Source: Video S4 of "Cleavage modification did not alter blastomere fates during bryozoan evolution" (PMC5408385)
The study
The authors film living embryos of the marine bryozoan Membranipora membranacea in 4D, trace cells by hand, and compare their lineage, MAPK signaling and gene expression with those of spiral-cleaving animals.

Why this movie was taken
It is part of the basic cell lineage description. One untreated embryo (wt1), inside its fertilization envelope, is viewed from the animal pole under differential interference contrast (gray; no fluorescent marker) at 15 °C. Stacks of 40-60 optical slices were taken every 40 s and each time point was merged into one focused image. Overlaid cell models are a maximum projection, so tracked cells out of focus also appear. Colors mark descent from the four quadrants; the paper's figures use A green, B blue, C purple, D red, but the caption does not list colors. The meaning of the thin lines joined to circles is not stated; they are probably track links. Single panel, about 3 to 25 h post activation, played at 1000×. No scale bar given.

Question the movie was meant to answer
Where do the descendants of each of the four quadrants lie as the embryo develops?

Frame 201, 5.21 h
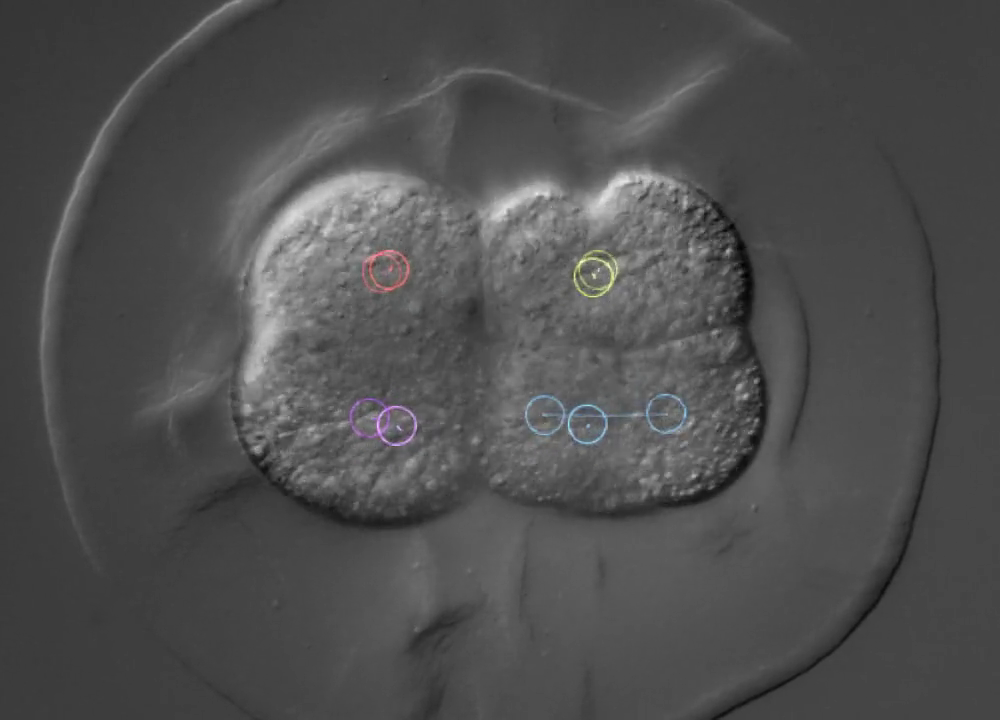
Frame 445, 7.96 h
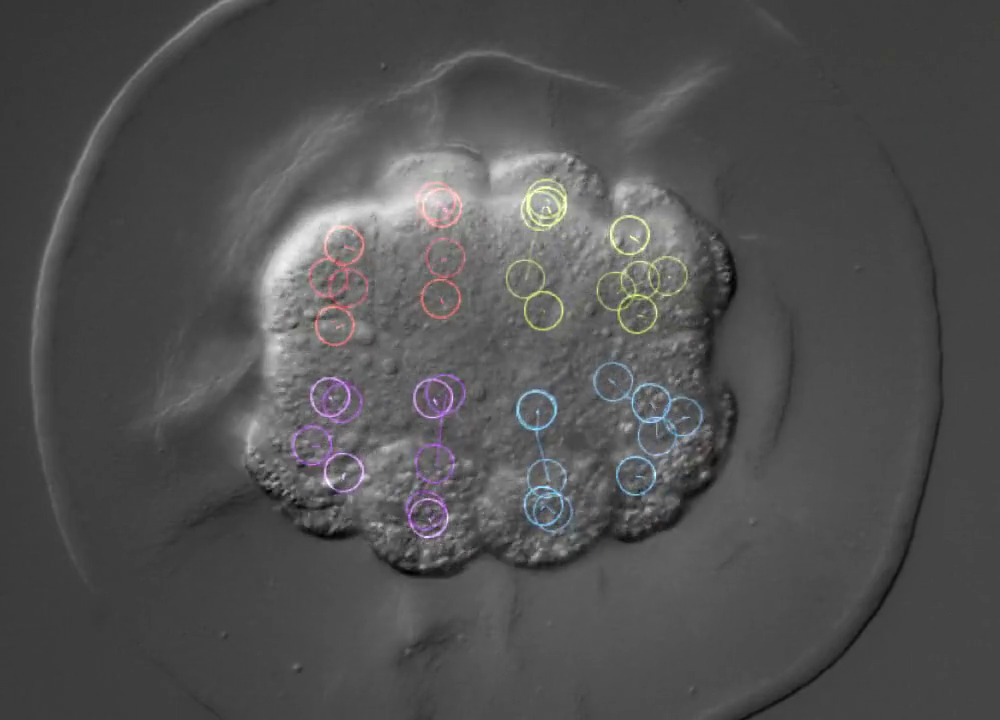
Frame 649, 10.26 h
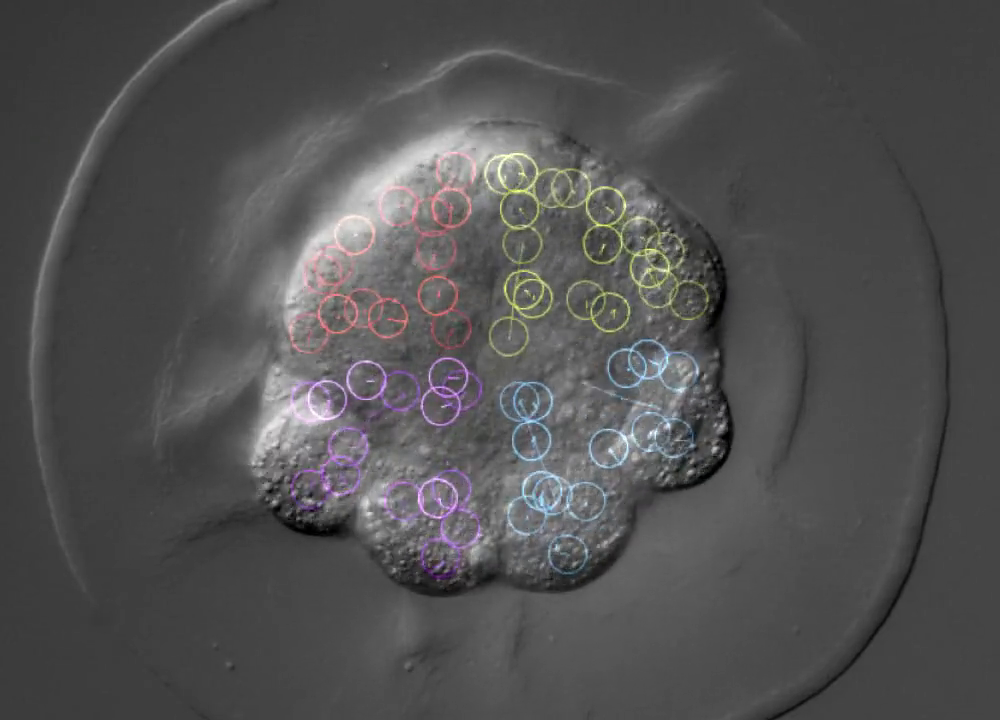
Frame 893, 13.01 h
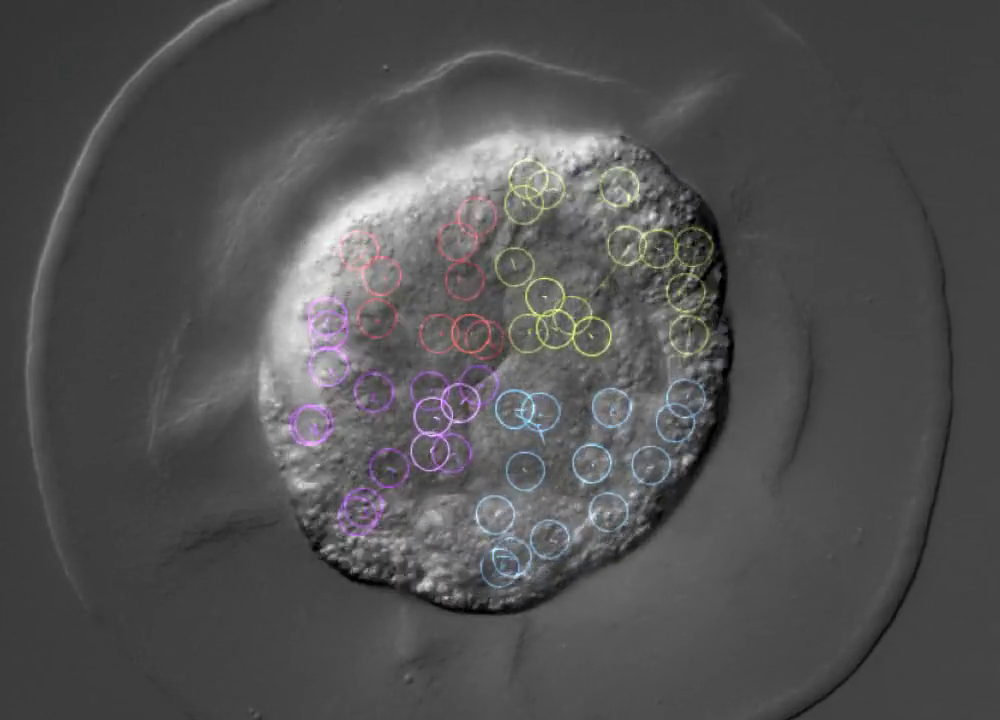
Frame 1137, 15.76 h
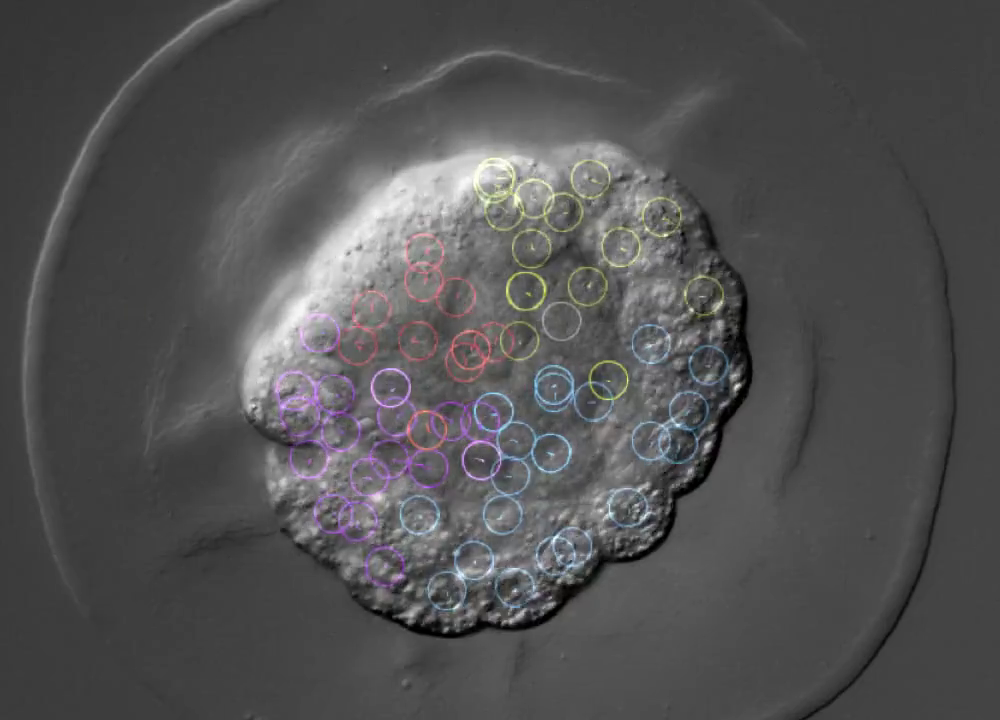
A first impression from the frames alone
One D-quadrant cell divides about 1.7 h after its three counterparts. Seen: the equivalent cell divides in A, B and C near 10.2-10.3 h, but D's stays a single track until about 12.0 h, while the layout is still nearly biradial. Established: in many spiral cleavers, cell-cycle delay and MAPK activity mark the organizer quadrant. Inference: D identity may first appear here as a longer cell cycle, before any shape difference. The notes report the same delay in a second untreated embryo, so tilt or a tracing slip is unlikely. The cause is unknown.

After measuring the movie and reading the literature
Posterior cell divides late: already reported
In this bryozoan embryo one cell on the future rear side divides about 1.7 hours after its three matching cells; the delay is real and repeats in a second embryo, but the source paper already names, plots and films it.

What could not be tested comes first: no movie or figure times this division under MAPK inhibition or after removing cells, so the cause of the delay is unknown.

The delay itself is there. The early bryozoan embryo has four near-identical quadrants, whose matching cells normally divide almost together. In the main movie the A, C and B counterparts split at about frames 641-653, whereas the D track stays single until 797-801. Video S3 colours this very quartet. In wt1 two spheres first appear at frames 639 (A), 647 (C), 651 (B) and 799 (D): D is 102 min behind the mean of the others, which fall within 8 min. In wt3 the frames are 657, 661, 661 and 797, about 1.5 h. So D is last in 2 of 2 embryos I scored, and in 3 of 3 plotted by the authors. These are all the authors' hand tracks. Overlay-free DIC neither confirmed nor excluded an earlier division, and wt4 could not be scored by eye.

The interpretation is partly supported. Births of the four cells differ by only minutes, so nearly all the lag is a longer cycle in this one cell. But this is not where D identity first appears: active MAPK marks 3D from 6.7 h, over three hours earlier. The cell is not alone either. Its sister 1d_e^12 is about 30-40 min late, and 3D is 3.5 h late, while 1d_i^12 is about an hour early. The quadrant is therefore retimed cell by cell, neither uniformly slowed nor tilted. Whether MAPK drives this is open: inhibitor added before the 3D signal gave no severe phenotype, though inhibition may have been incomplete. Local crowding is not excluded, and cell shape was not measured.

None of it is new. The cell is 1d_e^11. The paper states the delay in its Results, marks it in Fig. 4, devotes Video S3 to it, plots it in Figure S3 and compares it with molluscan D-quadrant asynchrony. The nearest other case I opened is the snail Ilyanassa, where 1d^11 divides about 65 min after 1c^11, but there 1d differs from birth. My figure of 1.5-1.7 h agrees with the plot; the text rounds it to 2 h. The finding is real and fully reported, so it scores low.

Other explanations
(1) Tracing slip or division hidden in depth: about 3%. Against: same cell late in wt1 and wt3, and plotted in wt4. For: manual tracing by one group; D lies in the bright shaded edge; DIC alone inconclusive.
(2) Broader D-quadrant slowing rather than one special cell: about 10%, partly true. For: sister 1d_e^12 is about 40 min late in wt1 and wt3 (about 30 in wt4, where C is later still, about 50), and 3D is 3.5 h late in all four embryos. Against a uniform slowing or a tilt: 1d_i^12 divides about 45-65 min EARLY and 1d_i^11 is among the first, in 3 of 3 embryos.
(3) Local crowding or stretching at the posterior edge instead of quadrant identity: about 10%; nothing here tests it.
(4) Direct consequence of 3D MAPK signalling: cannot tell. Timing permits it; Figures S7 and S8 do not score this division.
Rivals 2-4 concern cause and overlap with the description above.

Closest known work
PMC5408385 (source, opened): same cell, embryo, delay and reading; nothing is left as new.
PMC2676505 (Ilyanassa lineage, opened): 1d^11 divides about 65 min after 1c^11, with cycles of about 160 (1a/1b^11), 180 (1c^11) and 200 min (1d^11). Same kind of D first-quartet delay; differs in that cleavage is unequal, 1d differs from birth and much of the lag is inherited.
PMC10730015 (Ilyanassa organizer, opened): 3D MAPK and 3D cycle timing depend on micromeres, but 3D is accelerated there.
PMC6805352 (Platynereis brain lineage, opened): no such delay in the passages read.
Crepidula PMC5603038 and PMC3724503: search hits only, not opened.

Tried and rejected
Earlier hidden D division in overlay-free wt1 DIC: no clear furrow, but weak, because the method was not shown to detect a known division. wt4 in Video S2: cell not identifiable without tracks, not counted. Birth times from Video S3: sister spheres overlap, not usable. U0126 figures S7, S8: this division is not scored. My first draft said most other D quartet cells were within about 25 min of their counterparts and called the lag 'at least 13 times' the spread; corrected, since 1d_e^12 and 3D are also late and the ratio is only about 13 in wt1.

